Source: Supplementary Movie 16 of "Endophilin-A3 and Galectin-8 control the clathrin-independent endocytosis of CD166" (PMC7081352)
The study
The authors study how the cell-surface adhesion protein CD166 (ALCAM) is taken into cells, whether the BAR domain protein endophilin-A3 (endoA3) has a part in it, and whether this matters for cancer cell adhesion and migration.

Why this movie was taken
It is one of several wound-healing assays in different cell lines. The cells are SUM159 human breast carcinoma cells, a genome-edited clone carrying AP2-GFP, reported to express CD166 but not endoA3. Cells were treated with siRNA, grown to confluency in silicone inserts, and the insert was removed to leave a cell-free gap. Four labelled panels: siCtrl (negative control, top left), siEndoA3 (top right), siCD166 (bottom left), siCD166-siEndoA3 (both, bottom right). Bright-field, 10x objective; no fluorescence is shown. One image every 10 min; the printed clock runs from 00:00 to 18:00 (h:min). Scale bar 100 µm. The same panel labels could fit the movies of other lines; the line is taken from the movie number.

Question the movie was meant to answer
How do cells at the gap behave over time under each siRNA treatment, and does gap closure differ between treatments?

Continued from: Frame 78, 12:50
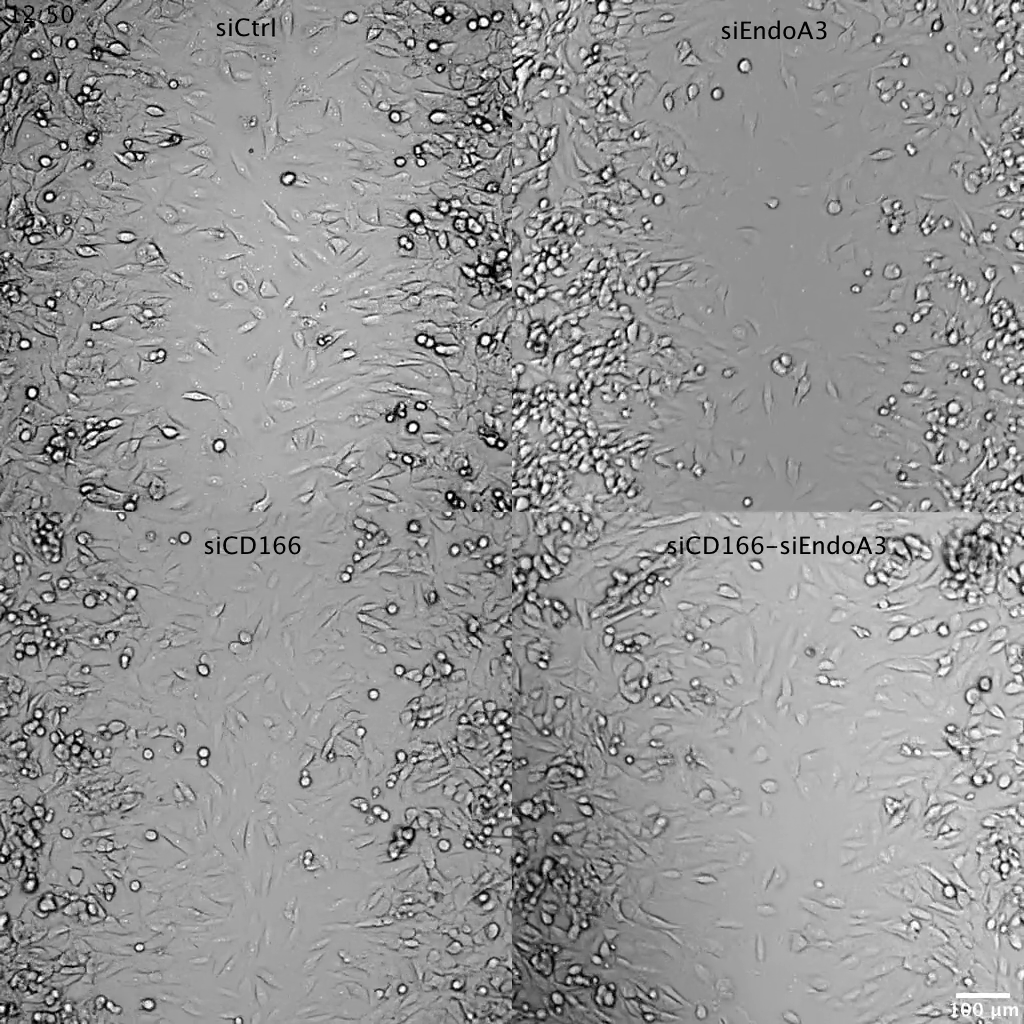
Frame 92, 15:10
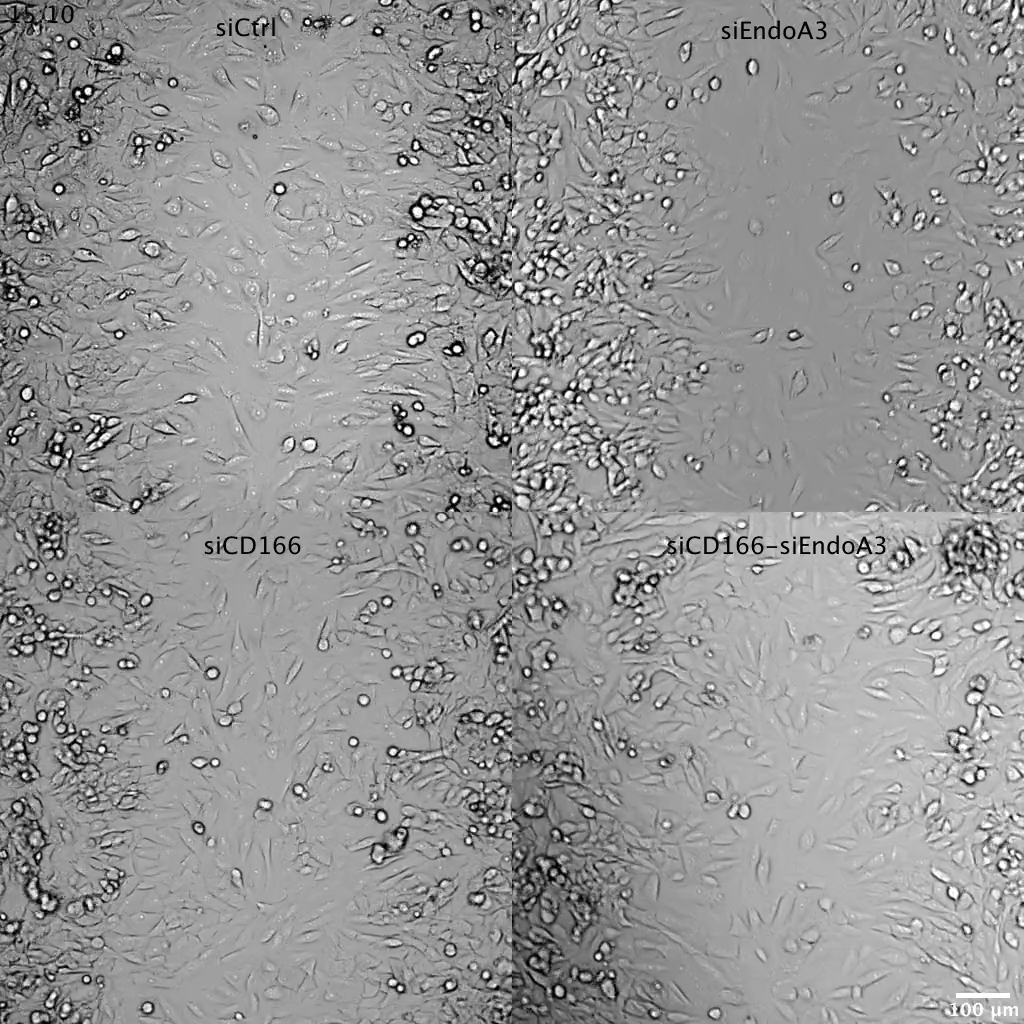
Divisions and crawling both continue in the gaps, alongside rounding that leads to no division. One siCtrl cell is round at 13:10 and 13:30, becomes a tight pair by 13:50, and the pair then re-spreads, a sequence that fits cytokinesis followed by integrin re-adhesion. The siEndoA3 pair formed at 12:50 has also re-spread by about 13:10. Of the two siCtrl cells that had rounded earlier, the lower one is replaced at 13:30 by two flat cells sharing a border, so it probably divided. The upper one has now been round for four hours, unusually long for mitosis, so it could be arrested or failing to re-attach.

Other siCtrl cells round and flatten again without splitting. The former companion of the flat cell is round at 13:00 and 13:10, then spreads as a single cell. One of two neighbours is round at 14:10, flat by 14:30 and round again by 15:00; the other also rounds and stays separate. These cells probably lose and regain substrate adhesion through bouts of cortical contraction, so rounding alone is not evidence of mitosis here.

SiCD166 cells cover nearly all their gap, siCtrl is mostly colonised, and double-knockdown cells keep filling their sparse lower gap. SiEndoA3 still has the clearest bare strip, but its rounded left layer loosens as more cells spread and move inward. Its lag is therefore incomplete coverage rather than arrest, still confounded by its wider start.

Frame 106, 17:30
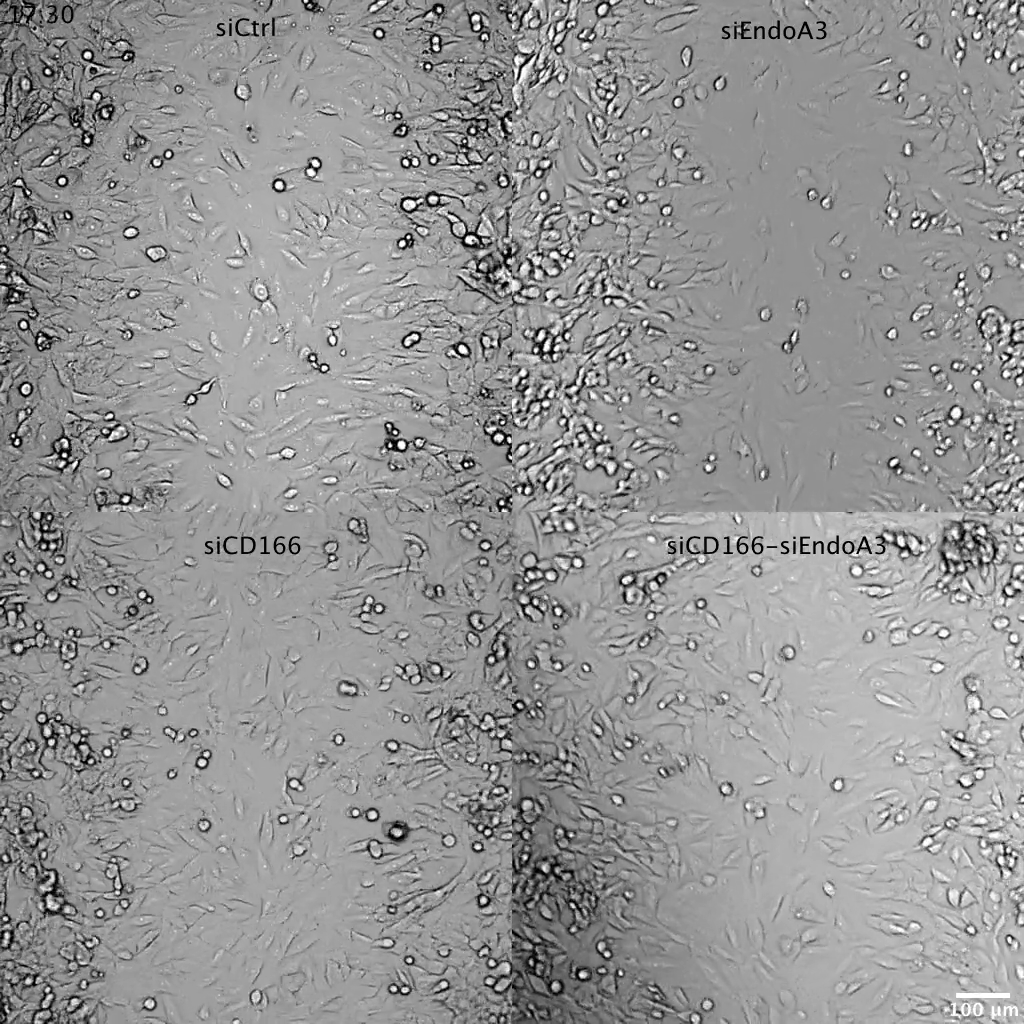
The cells have largely stopped gaining area: crawling and mixing go on, but the covered part of every gap hardly rises after 15:10, while division and death turn cells over. Contact between cells from both sides probably limits further net spreading. In siCtrl, one cell within the gap is round at 16:00, a tight pair by 16:20, and re-spreading by 17:10, as expected of cytokinesis followed by integrin re-adhesion. Another, round at 17:10, is a doublet by 17:30. The two neighbours that rounded earlier re-spread by about 16:10, each as one cell, so neither divided; their rounding was a reversible loss of adhesion. The upper long-rounded cell is still round after more than six hours, so it is probably arrested or unable to re-attach rather than in normal mitosis. Elsewhere in the siCtrl gap, next to an older dark, refractile body, a cluster of small round fragments appears within 10 min, by 15:30, and never spreads, probably from apoptosis.

In siCD166, an elongated clump compacts into a dense ball by about 16:00 and stays so, again suggesting other adhesions plus actomyosin tension.

SiCD166 is covered, siCtrl nearly so, and double-knockdown still thinner. SiEndoA3 stays sparsest, especially in the upper gap; its wider start, and this line's reported lack of endoA3, argue against crediting endoA3 loss.

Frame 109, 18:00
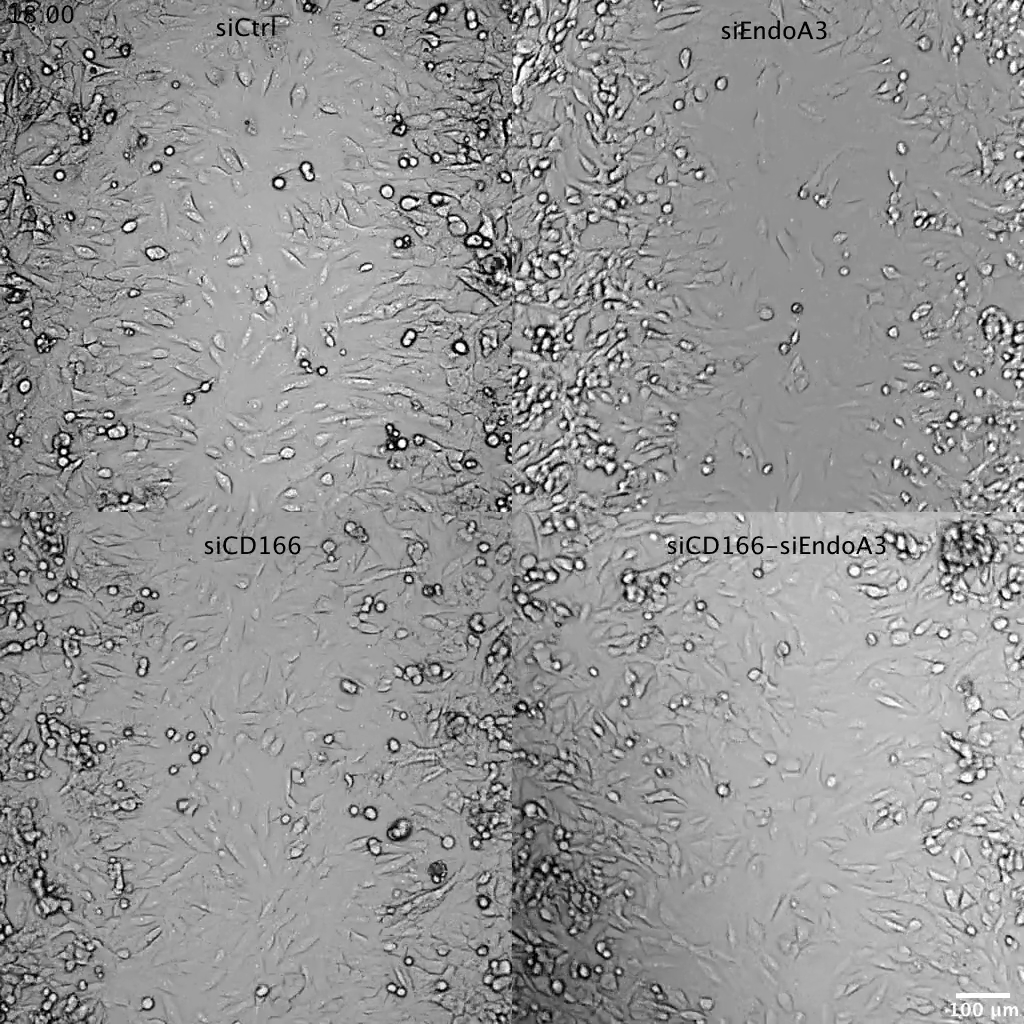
The cells end on a plateau, with little net movement or gain in coverage in this last half hour but visible turnover. In siCtrl, the doublet formed at 17:30 stays joined as a two-lobed pair, as expected after cytokinesis, and the long-rounded cell beside it is still round after nearly seven hours. In siCD166, a rounded pair near the left layer, already two-lobed at 16:30, only becomes more compact, so it shows persisting contact between two cells rather than a new division. Near the right siCD166 layer, another cell becomes rounded and knobbly by 17:50, then dark and granular by 18:00, probably apoptotic blebbing and condensation. The dense siCD166 ball stays compact until 17:50, then opens into a lobed body within 10 min; its compaction was therefore reversible, through relaxed tension or the start of dispersal.

By the end, siCD166 cells cover their gap most evenly, siCtrl nearly as well, double-knockdown cells more thinly, and siEndoA3 cells remain sparse. No treatment blocks crawling or mixing. SiCD166 covered more distance than the other three, but the double knockdown, which should also lack CD166, moved no farther than siCtrl during closure. With single fields and unequal starts, the movie therefore gives no consistent effect of CD166 or endoA3 siRNA.

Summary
SUM159 cells close a gap mainly as loosely coupled crawlers. In this mode, actin-driven protrusion at the free edge, integrin grip and myosin-driven rear retraction would supply the movement, though none of these molecules is imaged here. At 00:00 all gaps were empty, with rounded cells and clumps lying among the spread cells. By 01:30 the front rows had advanced in every panel and the margins were ragged. Single cells then ran ahead of the margins, first in siCD166-siEndoA3 (03:30) and later also in siCtrl (07:10). Opposing fronts merged in siCD166 around 09:10, and leaders met in parts of siCtrl and siCD166-siEndoA3 by 10:50, mixing rather than halting at a seam. From about 05:30, rounding for roughly 30–70 min followed by paired, re-spreading daughters showed divisions in siCtrl, siCD166-siEndoA3 and later siEndoA3; occasional apparent apoptosis removed cells. Other cells rounded and flattened again without dividing. Coverage levelled off after about 15:10. By 18:00 siCD166 and siCtrl were largely covered, siCD166-siEndoA3 was thinner, and siEndoA3 was sparsest. Several rounded clumps loosened or re-compacted, so other adhesions probably persist.

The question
The movie answers the question partly. It shows clearly that cells under every treatment leave the margin, crawl individually and enter the gap (00:00, 05:20, 09:10). The remaining gaps look different, but the starting gaps were unequal: about 370 µm in siCtrl, 400 µm in siCD166 and siCD166-siEndoA3, and 430 µm in siEndoA3. By distance, the two fronts together had covered about 270–290 µm in siCtrl, siEndoA3 and siCD166-siEndoA3 by 09:10, and about 330 µm in siCD166. The widest gap, in siEndoA3, therefore reflects its wider start rather than slower fronts, although its cells also stay thinner in the gap, perhaps because its margins were patchy and many cells poorly spread. SiCD166 fills first, but the double knockdown does not share that gain, so it cannot be credited to CD166 loss from single fields without knockdown checks. This agrees with the study's supplementary figure legend, which states that these siRNAs do not modify gap closure in this line.

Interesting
First, a detached siCD166-siEndoA3 cell migrated mostly along the gap, and a siCtrl leader repeatedly reversed. Crowded neighbours may therefore supply directional persistence. Confidence is low to moderate, from two cells. Tracking many detached and margin cells, with a Rac activity reporter, would test this.

Second, clumps broadened, compacted and loosened again, including in panels given CD166 siRNA. Other adhesions, perhaps cadherins, together with actomyosin tension could hold them. I am confident of the shape changes but not of the mechanism. Blocking N-cadherin or myosin II, with CD166 staining to confirm depletion, would separate these.

Third, rounding had several outcomes. One siCtrl cell stayed round beside a flat partner for about 12 h, then spread, rounded and spread again without dividing; another rounded at 11:10 and was still round nearly seven hours later, whereas dividing cells split within about 70 min. The first shows that long rounding can be reversible loss of adhesion rather than death or mitosis; the second may be arrested or unable to re-attach. I am confident of the time courses, not of the causes. A histone reporter with a death dye would distinguish these, and scoring every panel would show whether treatment matters.

